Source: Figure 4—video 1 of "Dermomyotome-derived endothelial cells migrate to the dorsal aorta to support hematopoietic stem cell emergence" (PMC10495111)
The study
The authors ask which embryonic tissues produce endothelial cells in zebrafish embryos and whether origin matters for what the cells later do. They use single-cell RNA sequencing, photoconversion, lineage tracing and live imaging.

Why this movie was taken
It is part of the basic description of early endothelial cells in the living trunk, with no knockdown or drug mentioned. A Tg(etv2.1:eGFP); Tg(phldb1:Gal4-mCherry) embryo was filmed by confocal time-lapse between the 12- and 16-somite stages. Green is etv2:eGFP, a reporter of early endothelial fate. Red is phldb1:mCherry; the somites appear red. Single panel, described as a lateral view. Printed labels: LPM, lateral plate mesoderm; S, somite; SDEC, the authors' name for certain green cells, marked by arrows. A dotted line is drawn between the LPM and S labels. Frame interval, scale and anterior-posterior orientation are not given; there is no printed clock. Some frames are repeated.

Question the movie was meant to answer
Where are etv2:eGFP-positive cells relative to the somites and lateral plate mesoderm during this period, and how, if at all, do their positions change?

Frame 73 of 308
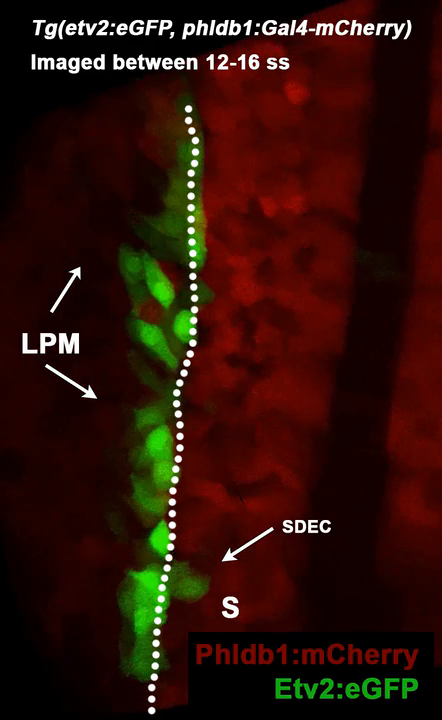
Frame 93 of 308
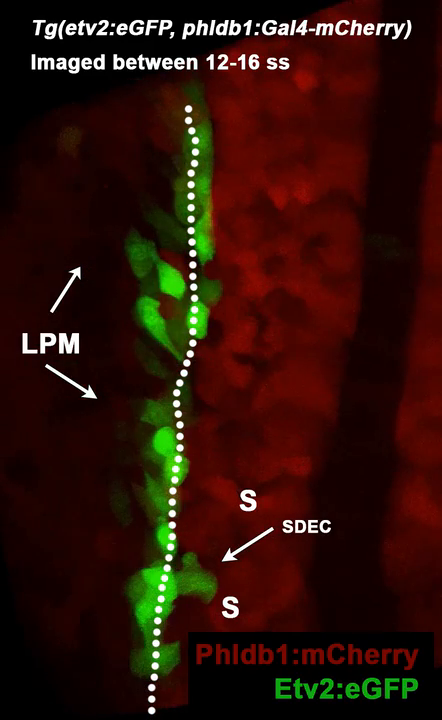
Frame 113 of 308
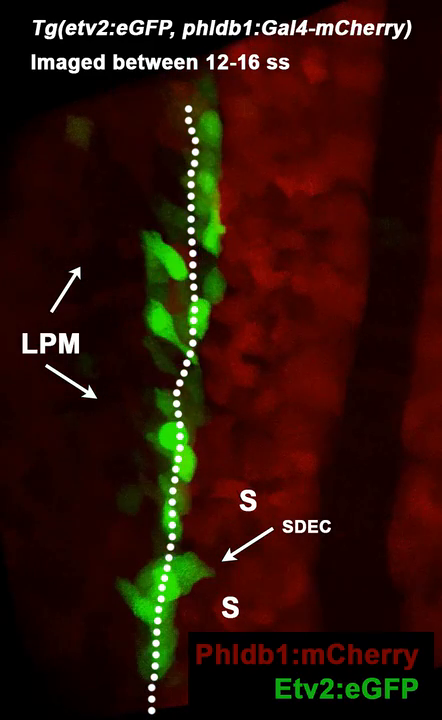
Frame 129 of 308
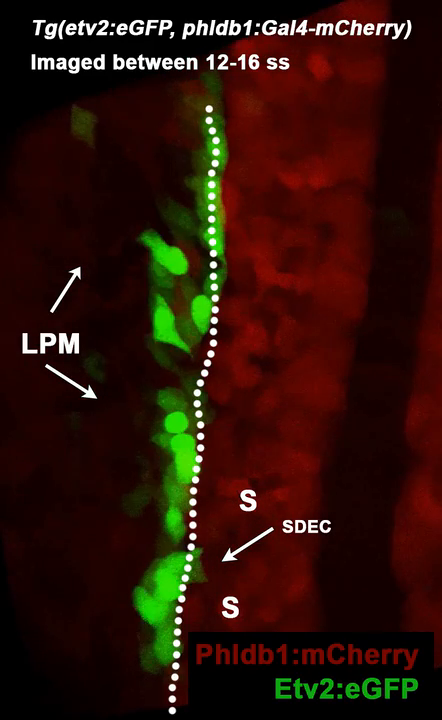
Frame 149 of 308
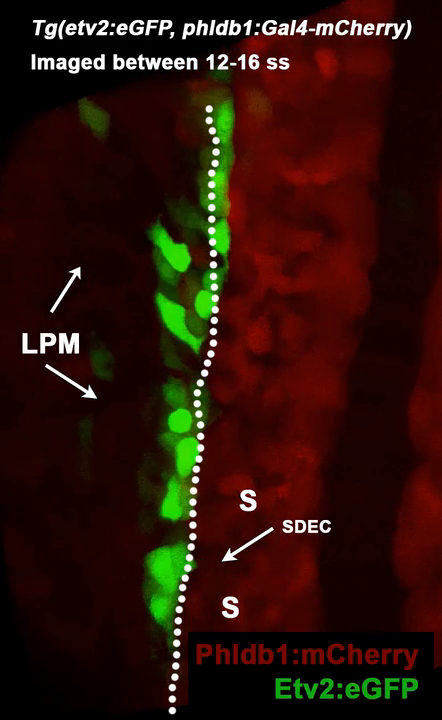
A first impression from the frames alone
Apparent column contact comes before somite-side cells are drawn into the column. Frames: the first SDEC meets or overlaps the column by about 73 and withdraws into it at 113-149. The unlabelled cell lies against column cells by about 113 and flattens into the edge by 122-129. A column process reaches the second SDEC by about 209-217, then the SDEC shifts laterally and overlaps the column by 249. Inference: contact may trigger retrieval or adhesion to the main angioblast population. The order also fits retracting protrusions, particularly for the first SDEC.

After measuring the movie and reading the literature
Somite vessel cells join neighbours; contact trigger unproven
Two somite-side vessel cells meet or overlap the main column of vessel precursors in projection before they draw back into it, but the movies cannot show true contact or that contact causes the move.

True contact and its effect could not be tested here: there is no depth, membrane label or ablation. What can be said is narrower.

In zebrafish a few endothelial cells arise in the somites and join the larger lateral plate stream. In this movie, apparent joining comes before withdrawal in 2 of 3 cells. The third borders the column from first sight, so it gives no order. Times need correcting: SDEC1 joins at about frame 20-52 depending on the measure, not 73, and SDEC2 at 180-184, not 209-217. SDEC1 withdraws after about 100 and SDEC2 after about 220. A tracked somite patch holds still from 172 to 244, so SDEC2's shift is not drift. SDEC2 may be two cells.

The cause is open. I first thought SDEC1 plainly reached out before contact. A threshold test narrows that: at strict thresholds it lengthens from 19 to 35 px while separate, but at the loosest it is linked by frame 20 after lengthening only 2 px. SDEC2 goes against self-driven reaching: its LPM-side edge stays put while the gap closes and a column hook meets it. So extension before contact holds for at most 1 of 2 cells.

Still, order alone does not show a trigger, since a cell must meet the column before merging. Beside SDEC1 the column edge advanced about 50 px over frames 16-100, and SDEC1's far edge also moved medially before withdrawing, well after joining.

The second movie is mixed. Its lower somite group joins a lateral plate cell at one time point, frame 58, and slides off at about 97-109, which fits contact first. Its upper group moves off between about 61 and 106 with no bright lateral plate cell beside it, which does not. Contact before filming and dim partners remain possible.

Sections place the lateral plate cells beneath the somite, so overlap in projection is a real rival. Cloche mutants lose all etv2:eGFP cells and so do not test somite cells without the column.

The paper already reports delamination, integration into the lateral plate cohort and movement to the midline. The passages read give no contact timing or trigger. Searches found related work but not this claim (read in 21, 26, 33). Only the joining times in two cells are left as new.

I favour ordinary joining (about 65%), with a contact effect on the last step possible (about 15%).

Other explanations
1. Contact triggers retrieval or adhesion (about 15%). For: joining precedes withdrawal in 2 of 2 cells with a separate phase; a column hook reaches SDEC2 first; the lower video 2 group joins an LPM cell once before leaving. Against: order must follow geometry, since a cell meets the column before merging; SDEC1 waits roughly 13-20 time points or more; upper video 2 group has no bright partner. No ablation.
2. Overlap at different depths, no real contact (about 15%). For: LPM lies under the somite in sections. Against: bright bridges and shape changes look like touching. Undecidable without z.
3. SDEC1 is a retracting process of an LPM cell (about 5%). For: at threshold 12 it is linked by frame 20, and it ends as a fan then a spike. Against: separate at frames 4-16 at all thresholds 12-36; the authors call it somite-derived.

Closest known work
Nearest: PMC10495111 (opened, the source): same cells, delamination and integration. Left over: only the order and timing of apparent joining in two cells.
PMC8863375 (opened by passages): somite morphogenesis needed for LPM angioblasts to reach the midline; not somite-derived cells meeting the column.
PMC4468421 (opened by passages): Elabela/Aplnr in angioblast midline migration; not somite-derived cells.
PMC13020419 (opened by passages): single sclerotome cells attach to and penetrate formed vessels; later stage, other cell type.
Nguyen 2014 and Zhao 2022: known only as cited in the source; not opened.

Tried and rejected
My earlier claim that SDEC1 extended before contact was narrowed: it depends on threshold. My claim that the lower video 2 cell simply ignored its LPM neighbour was dropped: they join at frame 58. Phase correlation for drift disagreed between regions (about 2 versus 41 px) and was unused. One patch track failed (score 0.11) and one was weak (0.67). Fixed-row traces mix cells for the unlabelled cell. The dotted line was filled in and crosses SDEC1's gap, so thresholds there are uncertain. Saturated borders inside the column hide cell limits. Video 2 components were not corrected for somite drift.

